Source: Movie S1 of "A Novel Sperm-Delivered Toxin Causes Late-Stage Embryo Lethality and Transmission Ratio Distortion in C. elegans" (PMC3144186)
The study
The authors study two neighbouring C. elegans genes, peel-1 and zeel-1, present in some wild strains and absent from others. peel-1 acts through the sperm parent and zeel-1 acts in the embryo. They ask what each gene does and how embryos develop with one but not the other.

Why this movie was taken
It is part of the basic description of "peel-1-affected" embryos, meaning embryos lacking functional zeel-1 whose sperm parent carried peel-1. Two such embryos lie side by side in their eggshells; the right-hand one is about 2 h older. Part of another embryo shows at the top edge; the paper does not describe it. Live transmitted-light imaging (looks like Nomarski/DIC), greyscale, with no fluorescent marker. One image every 10 min, starting before either embryo elongates; 64 frames, so about 10.5 h if each frame is one time point. No clock or scale bar. Movie S2 shows the same embryos in another focal plane; Movie S3 is a wild-type embryo. Not stated for this movie: whether the sperm came from a male or a hermaphrodite.

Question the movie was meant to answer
How do the shape, movement and tissues of these embryos change over time, and does development depart from normal, and if so when and how?

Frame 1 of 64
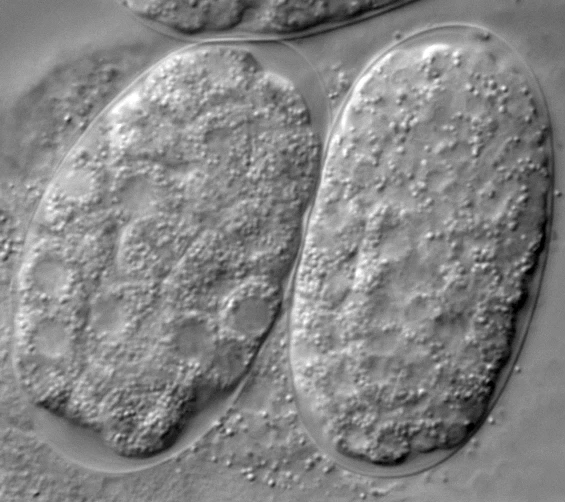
Each eggshell holds a *C. elegans* embryo that must turn a ball of cells into a worm without growing. In normal embryos, division and gastrulation place gut and muscle precursors inside, then epidermal cells enclose the body. Actomyosin in the epidermis squeezes the embryo around its circumference, so it lengthens and folds. Body-wall muscle, working through its attachments to the epidermis, starts twitching and is needed to extend past twofold. Here the sperm parent supplied the *peel-1* effect and the embryo has no functional *zeel-1* to set against it. Earlier genetics showed that this combination is usually lethal, so the movie asks when development departs from normal and which tissues falter.

Both embryos are still before elongation, compact and unfolded within their shells. The younger left embryo is still made of rather large, yolk-packed cells, whose nuclei appear as smooth, granule-free discs, and a granular lobe of cells bulges into the space at one pole. The older right embryo has divided further: its cells are smaller and less distinct, and yolk granules are sparser toward one end, probably the future head, and denser at the other, where gut precursors may contribute. Neither shows an obvious defect, but one optical plane cannot establish that all cells are normal.

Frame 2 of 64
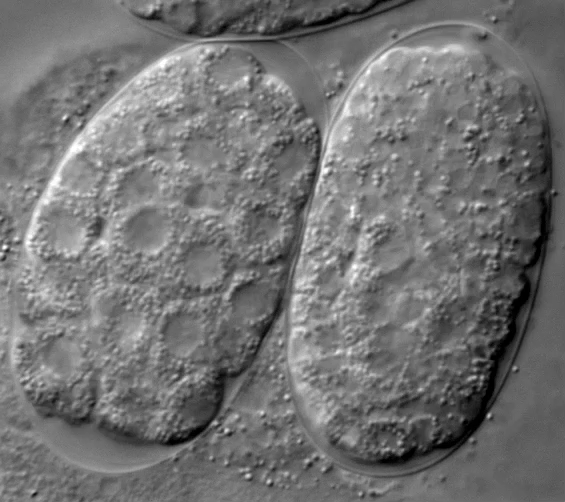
The younger left embryo is still in its proliferative phase, and over these 10 minutes its cells have rearranged or divided enough to change the whole section. Many round, granule-free nuclei now sit across the embryo, including the half where few were clear before. Related cells in early *C. elegans* embryos divide in near-synchronous rounds, so some were probably in mitosis earlier, with no intact nuclear envelope to exclude yolk, and have now re-formed nuclei. Cells shifting through the focal plane could also contribute, and no single division can be followed here. At the pole, the single narrow lobe has become a broader, rounded mass separated from its neighbour by a cleft, consistent with cell division or repositioning.

The older right embryo changes more subtly: its small cells and yolk granules shift, and one flank becomes more scalloped as individual surface cells bulge outward. It has not begun elongating, and neither embryo shows a recognisable defect.

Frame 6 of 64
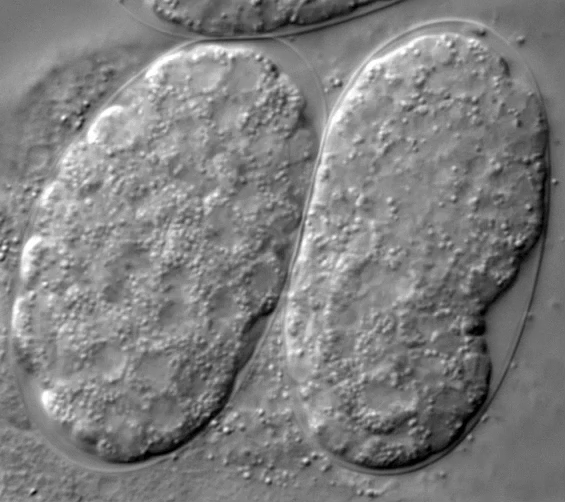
The older right embryo has begun body shaping. Its scalloped flank buckles inward over roughly ten minutes, between frames 4 and 5, then deepens into a notch by frame 6, giving a bean-to-comma outline. This flank is therefore probably ventral, with a broad head end and a yolk-rich tail end. In normal embryos, epidermal sheets meet over the ventral side, then actomyosin contraction around the circumference starts elongation. Those events probably underlie this bend, though epidermal borders cannot be seen. A small rounded cell or fragment sits in the notch. It could be a ventral cell not yet covered or a shed cell, and does not by itself show failed enclosure.

The younger left embryo keeps proliferating. Its large nuclei give way to smaller, more numerous ones, with paired nuclei in frame 4 that may be sisters, while surface cells bulge along one flank and the polar cleft smooths out. So far both resemble normal development.

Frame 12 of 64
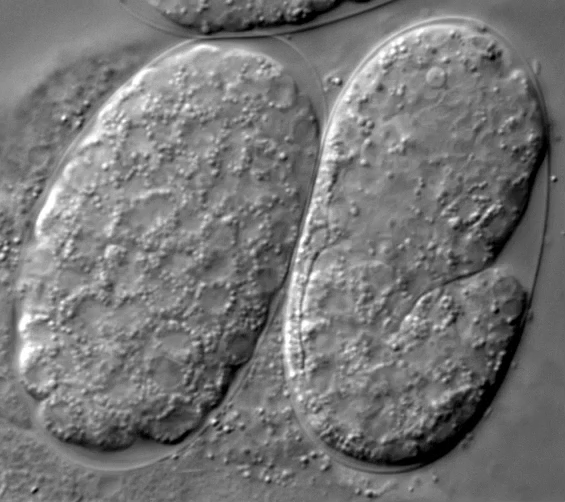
The older right embryo is now converting circumferential squeezing into length, and because its shell confines it, the lengthening body folds ventrally. The comma notch becomes a deep cleft, and the tail swings forward against the ventral body, reaching roughly 1.5-fold. The ventral surface lining the cleft becomes smooth as the small rounded cell disappears from view by about frame 9. Nothing bursts through, so the epidermis has probably sealed well enough to carry actomyosin tension. A fine, jagged line appears just inside the dorsal surface from frame 10, perhaps the boundary between epidermis and deeper tissue. The small round disc in the head from frame 11 could be a programmed-death corpse, common in normal embryos at this stage, or a vacuole.

The younger left embryo has not begun elongating. Its nuclei and yolk keep rearranging, consistent with continued division, while polar lobes repeatedly form and reshape. Elongation at this stage does not yet require muscle, so the older embryo's progress says little about muscle function.

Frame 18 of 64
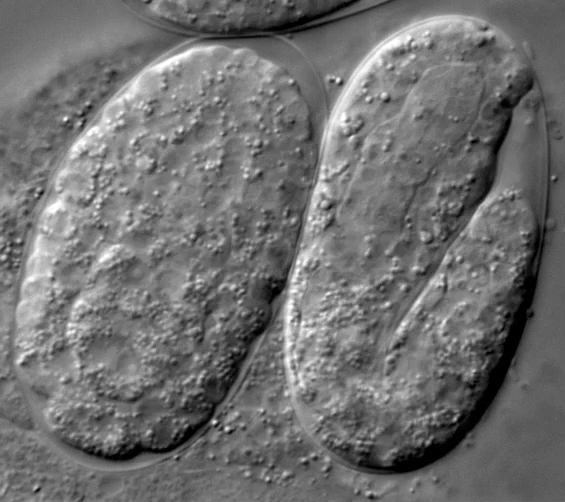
The older right embryo lengthens quickly and then loses ground, the first possible departure from normal. Epidermal squeezing probably drives its tapering tail along the ventral body to roughly 1.7-fold by frame 15. It takes about 50 minutes to go from 1.35-fold to there, a pace close to that of the wild-type embryo in Movie S3. The tail tip then lies farther back in frame 16, at roughly 1.6-fold, becomes blunter, and makes no net advance through frame 18, leaving a fluid-filled gap beside the head. The wild-type embryo passes from this length to nearly twofold in 10 minutes. Muscle begins twitching around this stage, but mutants without working muscle attachments still reach about twofold (PMC3419604). A lasting setback here would therefore point first to epidermis that cannot hold tension, although a twitch or roll out of focus is possible at ten-minute sampling. Organ formation nevertheless continues: smooth boundaries now outline the pharyngeal primordium, probably along its basement membrane. The small, dark bulges at the ventral head in frame 18 could be surface cells losing cohesion, though no rupture is visible.

The younger left embryo is sorting its tissues. Yolk concentrates posteriorly, probably in gut precursors, a regular row of surface cells lines one flank, and the opposite flank begins to indent, perhaps the first ventral bend.

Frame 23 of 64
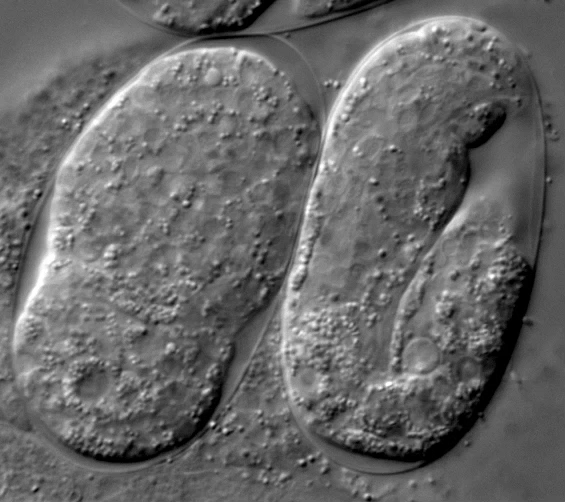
The older right embryo has stalled, and this now looks like a real departure from normal. Over about 50 minutes its tail makes no net advance along the ventral body, staying near 1.6-fold, while the wild-type embryo in Movie S3 takes about 30 minutes to go from this length past twofold and begin changing posture between images. Its fold keeps nearly the same position in every frame, so a passing twitch no longer explains the setback well. An epidermis that cannot hold tension fits better; missing muscle pull could add to it, but embryos with defective muscle still reach about twofold. The body is also losing its even contour: the ventral head buckles into a rounded knob beside a deep groove, and yolk-rich tissue bulges from the outer side of the tail. A large, smooth round body comes into view near the tail fold by frames 21–22 and then keeps its width. It could be a vacuole, but its place beside yolk-rich gut tissue also suits a large gut-cell nucleus. Pharyngeal outlines fade, perhaps through a focal shift.

The younger left embryo smooths its scalloped surface, then bends ventrally by frames 22–23, so epidermal contraction has probably begun. The shallow dorsal dent opposite is worth following.

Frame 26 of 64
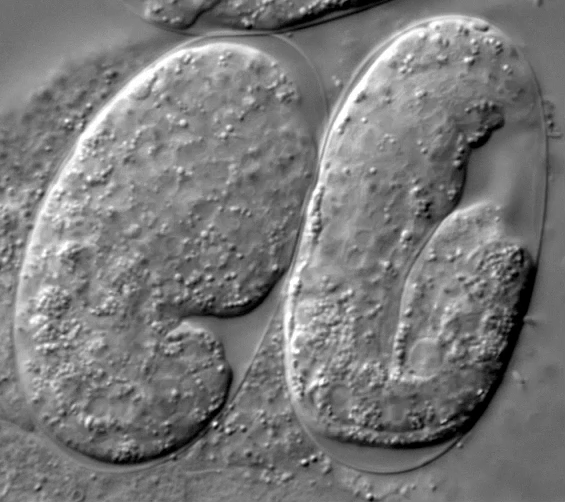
The younger left embryo is now shaping its body vigorously. Its shallow ventral bend deepens at every time point into a sharp comma fold, with the blunt tail curling toward the head. The dorsal dent deepens briefly in frame 24, shrinks in frame 25 and is gone by frame 26. It was therefore not a lasting defect; bending probably draws the outer dorsal surface taut. Epidermal actomyosin probably drives this, so early morphogenesis does not yet look impaired. By frame count, it reaches the comma stage about 3 h after its sibling, more than the stated 2 h age gap, perhaps through slower development or inexact timing.

The older right embryo remains stalled: its tail gains no ground and its posture barely alters, fitting absent muscle pull, although ten-minute sampling could miss twitches. Its posterior bend has drawn back from the shell since frame 24, possibly slight shortening or a shift. The ventral head knob breaks into small lobes, suggesting local loss of surface integrity, and the vacuole-like body persists.

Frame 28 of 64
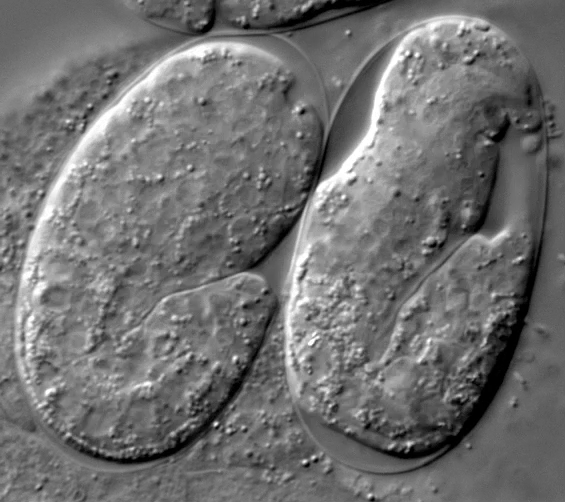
The older right embryo now changes shape without lengthening. Its dorsal head and neck peel away from the eggshell, slightly in frame 27 and widely by frame 28, leaving a concave, narrowed neck above a broader trunk. Epidermal actomyosin may still be squeezing the neck unevenly while the trunk bulges. A shift of the whole head or a muscle contraction is also possible, so this new posture does not settle whether muscle works. The tail makes no clear advance, and its tip becomes notched. Small rounded bodies now lie between the ventral head and the shell, probably shed cells or blebs, which strengthens the case for poor surface integrity there.

The younger left embryo elongates fast: its blunt tail presses against the ventral body, then tapers and slides forward to nearly 1.5-fold within 20 minutes. Epidermal squeezing therefore appears effective. A small notch opens on its ventral head, roughly where its sibling later buckled, but it could be a normal sensory-organ depression.

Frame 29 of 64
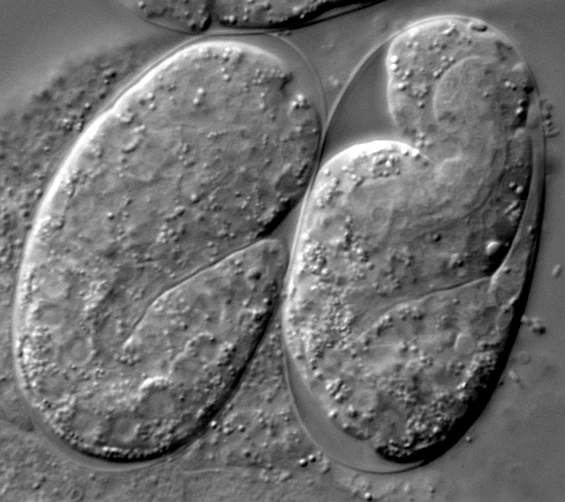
The older right embryo is bending sharply without clearly elongating. Within ten minutes its dorsal neck kinks into a deep fold, while the ventral neck and trunk swing across the former fluid gap to lie against the tail and shell. Dorsal muscle contraction could do this, but so could passive buckling under uneven epidermal tension, or a roll; one frame cannot separate them. The tail tip is now a thin wedge between trunk and shell, reaching slightly farther forward, perhaps because the trunk squeezes it.

The pharynx stands out again as a smooth-edged tube with a rounded front end, curving with the neck into the trunk. Its earlier fading was therefore probably focal, and organ formation has continued despite the body-shape defect. The ventral head groove has left view, so it may have rolled away rather than healed.

The younger left embryo keeps elongating: its narrowing tail slides farther forward, past about 1.5-fold, while the small ventral head notch persists.

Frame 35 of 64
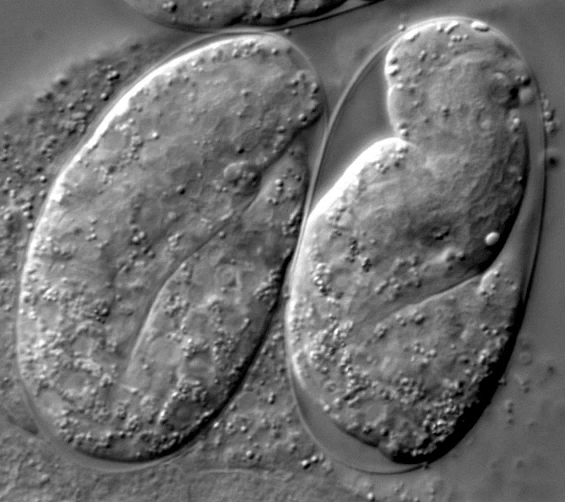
The younger left embryo reaches the length at which its sibling failed, but not smoothly. Its tapering tail slides toward the head to about 1.7-fold by frame 31, at a pace close to that of the wild-type embryo in Movie S3. It then draws back and blunts in frame 33, leaving a fluid gap, where the wild-type tail runs on to nearly twofold, before it advances again to about 1.75-fold by frame 35. A first muscle twitch or roll could do this, as could epidermis briefly losing tension, so the dip alone is not yet an arrest. Its small head notch vanishes, but a new indentation and rounded bulge form farther back along the ventral side. The granular disc there in frame 35 may be a corpse or a rounded, poorly attached cell.

The older right embryo stays arrested almost five hours after its comma stage, when the wild-type embryo is well past threefold, tightly folded and rolling. Its dorsal neck kink persists, opening only gradually, which favours passive buckling over muscle contraction. Rounded bodies persist at its ventral head, probably blebs or detaching cells. A dark hollow also shows in the mid-trunk from frame 33; Movie S2, a nearer plane, has a clear round vacuole there already, so tissue is swelling or dying inside while the surface fails.

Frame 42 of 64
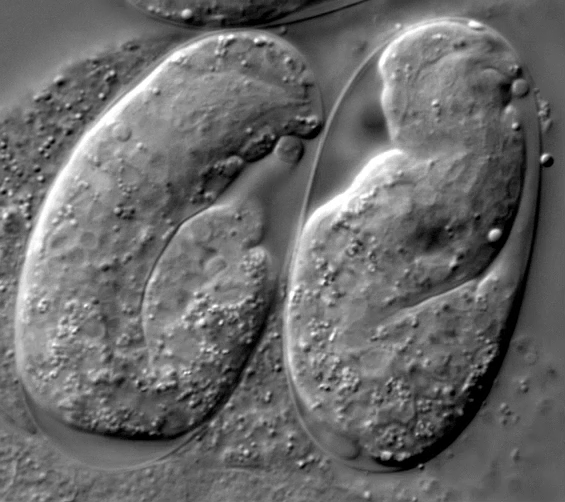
The younger left embryo now fails near the length where its sibling stalled, which points to a defect tied to developmental stage. Its tail reaches the ventral head by frames 36–37 but goes no farther, and its shape gives way: by frame 39 the end has narrowed to a finger, and by frame 40 the outer side of the tail is pinched above a swollen base. In frames 41–42 the middle of this finger fades while its rounded tip stays in place beside the head, so the finger has probably tilted out of the plane rather than broken or withdrawn. The posterior bend leaves the shell while the tip stays put, so the body has probably shortened. The epidermis probably cannot hold its shape under actomyosin tension; absent muscle pull could contribute, but would not by itself readily explain a pinched tail. Ventral head cells round into lobes, yet the pharyngeal outline sharpens, so organ formation seems to continue.

The older right embryo stays arrested and kinked, and it is leaking. A blurred mass gathers beside its dorsal neck from about frame 37, and Movie S2 resolves this as club-shaped material extruded from the head. A smooth oval body also swells between the posterior and the shell by frames 41–42. Its epidermis has therefore opened in places, although the body holds its overall form.

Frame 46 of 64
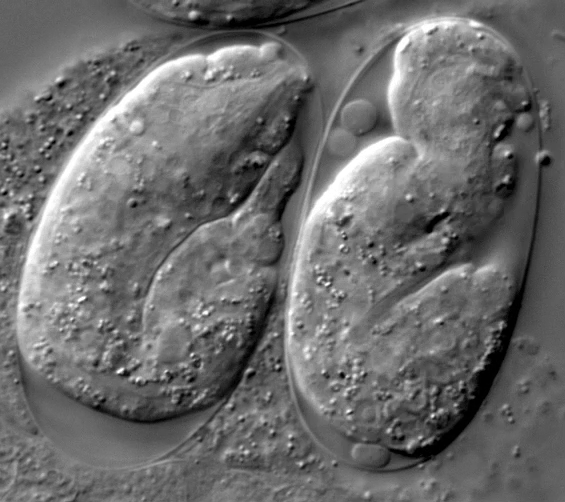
The younger left embryo keeps its tail but not an even, tapering shape. The thin posterior end is in focus again from frame 43 as a finger reaching toward the head, on a swollen, knobbly base. This constriction suggests uneven squeezing or local weakness in the epidermis. The body gains no clear length. Its posterior bend draws steadily farther from the shell, and by frame 46 the dorsal head has separated too and become lobed, so the embryo is probably shortening or deforming.

The older right embryo stays arrested and kinked. In frame 46 its ventral trunk leaves the shell, reopening a gap beside a blunter tail, with lobes along the ventral head and neck. The blurs beside its dorsal neck sharpen into two smooth spheres, and the oval body behind its posterior grows by frames 45–46. Both are probably material leaking through a damaged epidermis, since Movie S2 shows a stalk of extruded material running from the head to a rounded end in the same gap. Part of frame 46's abrupt change may still be a roll or focal shift. Its pharyngeal outline persists despite the deteriorating surface.

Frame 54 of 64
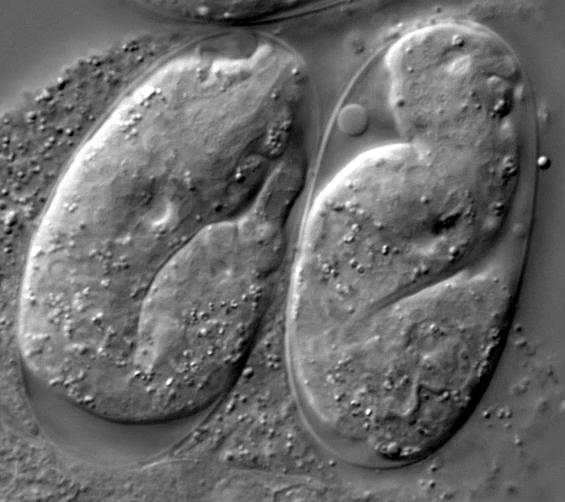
Both embryos are now arrested, with tissue changing inside bodies that no longer elongate. Over about 80 minutes the kinked neck of the older one and the finger-like tail of the younger one hardly move, whereas the wild-type embryo in Movie S3 changes posture between almost every pair of images once past twofold. This argues strongly against sustained rolling and fits failed muscle action, though brief twitches could still escape ten-minute sampling.

The older embryo's ventral gap narrows again by frame 47, so its opening in frame 46 was temporary. The smooth spheres beside its dorsal neck change position and focus from frame to frame. They are probably leaked material, at least partly tethered, because Movie S2 shows a rounded mass in this gap still joined to the head by a stalk for part of this time. A sinuous line becomes clearer in its yolk-rich posterior, perhaps gut lumen folded in a body too short for it, which would mean gut formation continues.

The younger embryo's surface deteriorates further: a smooth body grows between its indented head and the shell, probably leaked material, and ventral head cells round into lobes. A crater-like hollow enlarges in its trunk, and Movie S2 shows clear vacuoles in this trunk at the same time, so cells there are probably swelling or dying. Its posterior retreat has levelled off.

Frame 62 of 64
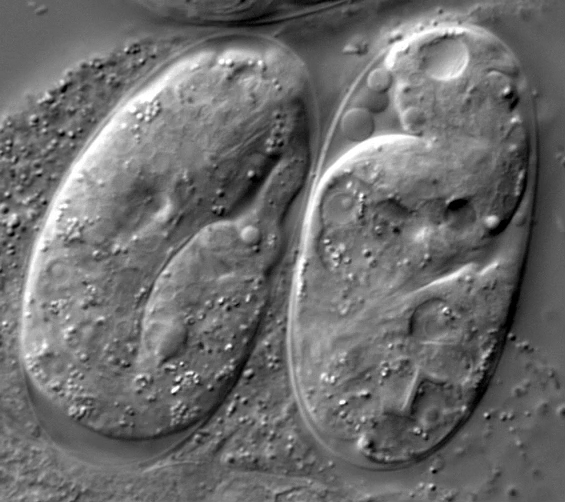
The older right embryo remains arrested and is now degenerating. A vacuole in its head, faint at frame 54, gains a sharp rim and roughly doubles in width by frame 62, while dark cavities open more widely in the trunk. Swelling, dying cells would explain both: other work shows that PEEL-1, with a partner protein, makes membranes leaky to cations and cells swell (PMC12136403). The number of spheres in view beside its dorsal neck fluctuates between one and three as they drift through focus, so it does not by itself show continuing leakage. Gut differentiation nevertheless appears well advanced: a large round nucleus with a prominent nucleolus, typical of intestinal cells, becomes clear in the trunk, while the posterior sinuous line becomes a sharp-angled boundary, perhaps a distorted lumen. A dorsal dent appears only in frame 57, too brief to show muscle contraction.

The younger embryo keeps its finger-like tail without lengthening. Its head smooths and its posterior creeps back toward the shell, so the earlier dorsal head indentation and retreat were partly reversible. The smooth body beside its head leaves this plane, but in Movie S2 new droplets gather over the head toward the end, so leakage has not stopped. The trunk crater does not keep enlarging here. A small round body sharpens at the tail base, possibly a corpse or droplet.

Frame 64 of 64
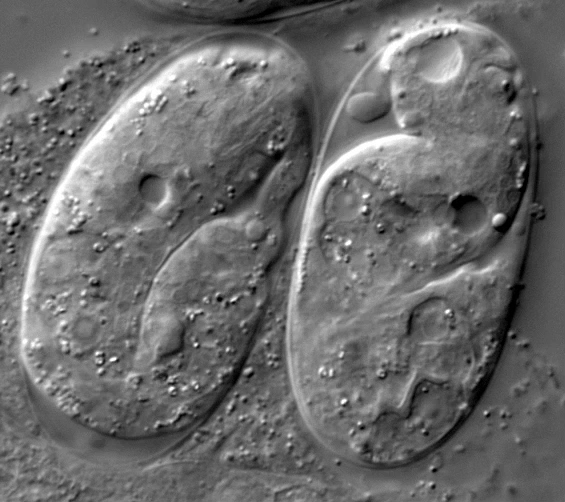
Neither embryo resumes elongation in these last 20 minutes, and both continue to degenerate internally. In the older embryo, a dark trunk cavity opens into a large round vacuole by frame 63, then largely holds its size, while the head vacuole persists. The younger embryo's trunk crater rounds up in frame 63 and is a sharp-rimmed vacuole by frame 64. Movie S2 showed vacuoles in this trunk hours earlier, so this one may have moved into the plane rather than newly formed. Swelling, dying cells probably produce both, though failed fluid balance is possible.

The spheres beside the older neck go from three to two to one oval body, through fusion or drift out of focus. Its folded gut boundary shifts but persists, as does the nucleolated nucleus.

Overall, both embryos start morphogenesis, then fail before twofold without visible sustained rolling, while pharynx and gut differentiation proceeds. Combined muscle and epidermal failure fits best. The stall before twofold, the pinched tail and the leakage point to the epidermis, since loss of muscle alone would allow about twofold; the lack of rolling points to muscle. A published commentary on this study likewise names muscle and epidermis as particularly affected (PMC3144190). This movie cannot show which fails first.

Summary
In normal *C. elegans* embryos, epidermal actomyosin squeezes the body into length, and muscle must pull through its epidermal attachments to extend it past twofold. These peel-1-affected embryos began this programme and could not finish it.

The older embryo reached comma at about 50 min and roughly 1.7-fold by 2.3 h. It then lost ground and stalled, its ventral head became lobed, and its dorsal neck kinked at 4.5–4.7 h. The younger embryo passed comma at about 4.2 h and reached 1.7-fold by 5.0 h. Its tail drew back, recovered to about 1.75-fold by 5.7 h, then stalled too, with a finger-like end on a swollen base.

Both bodies kept their overall form, but the epidermis did not stay sealed: smooth bodies collect between embryo and shell, and Movie S2, a nearer plane, shows leakage from both embryos. Inside, pharyngeal outlines appeared, and the older embryo developed gut-like features. Vacuoles opened in both. Epidermal and muscle activity are inferred from shape.

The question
The movie answers partly. It shows clearly that development departs from normal during elongation, before twofold: frames 15–23 for the older embryo and 31–46 for the younger. Comma formation looks ordinary (frames 6 and 26). Tissue shape then deteriorates unevenly (frames 28–29, 46). Vacuoles are obvious late in this plane (frames 54–64), but Movie S2 shows them from about frame 29 in the older trunk and about frame 43 in the younger.

Sustained rolling is absent: posture barely changes between images in frames 46–54, while the wild-type embryo in Movie S3 changes posture between almost every pair of images after twofold. Ten-minute sampling could still miss twitches. Muscle-defective mutants reach about twofold (PMC3419604), so stalling earlier, with lobes, constrictions and leaks, points to epidermal failure as well as muscle. One unlabelled plane cannot show which fails first.

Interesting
1. From an early fold of about 1.35-fold, both embryos took about 50 min to reach 1.7-fold, close to the wild-type pace in Movie S3, although they did so about 2.7 h apart. Wild type then reached nearly twofold in 10 min, whereas both of these slipped back. A stage-linked requirement, or toxicity that begins at this stage, may explain the abrupt failure. Moderately sure, with two embryos; test by shifting temperature and timing arrest across many embryos.

2. Deformation was local and differed between embryos: a neck kink in one, a constricted tail in the other. The epidermis may fail wherever tension or adhesion is weakest. This is tentative, because rolling and focus contribute. Test with junction, actin and muscle markers in fast 3D imaging, and by reducing actomyosin contractility.

3. Vacuoles opened in the head and trunk of the older embryo and in the trunk of the younger. Other work describes necrotic vacuoles in PEEL-1-affected embryos and shows that PEEL-1 with PMPL-1 makes cells leaky to cations and swollen (PMC12136403), so dying cells are the likeliest source. Failed fluid balance, perhaps through the excretory system, remains possible. Test with excretory, gut and membrane markers plus a cell-death dye, comparing them with embryos arrested by muscle mutations alone.

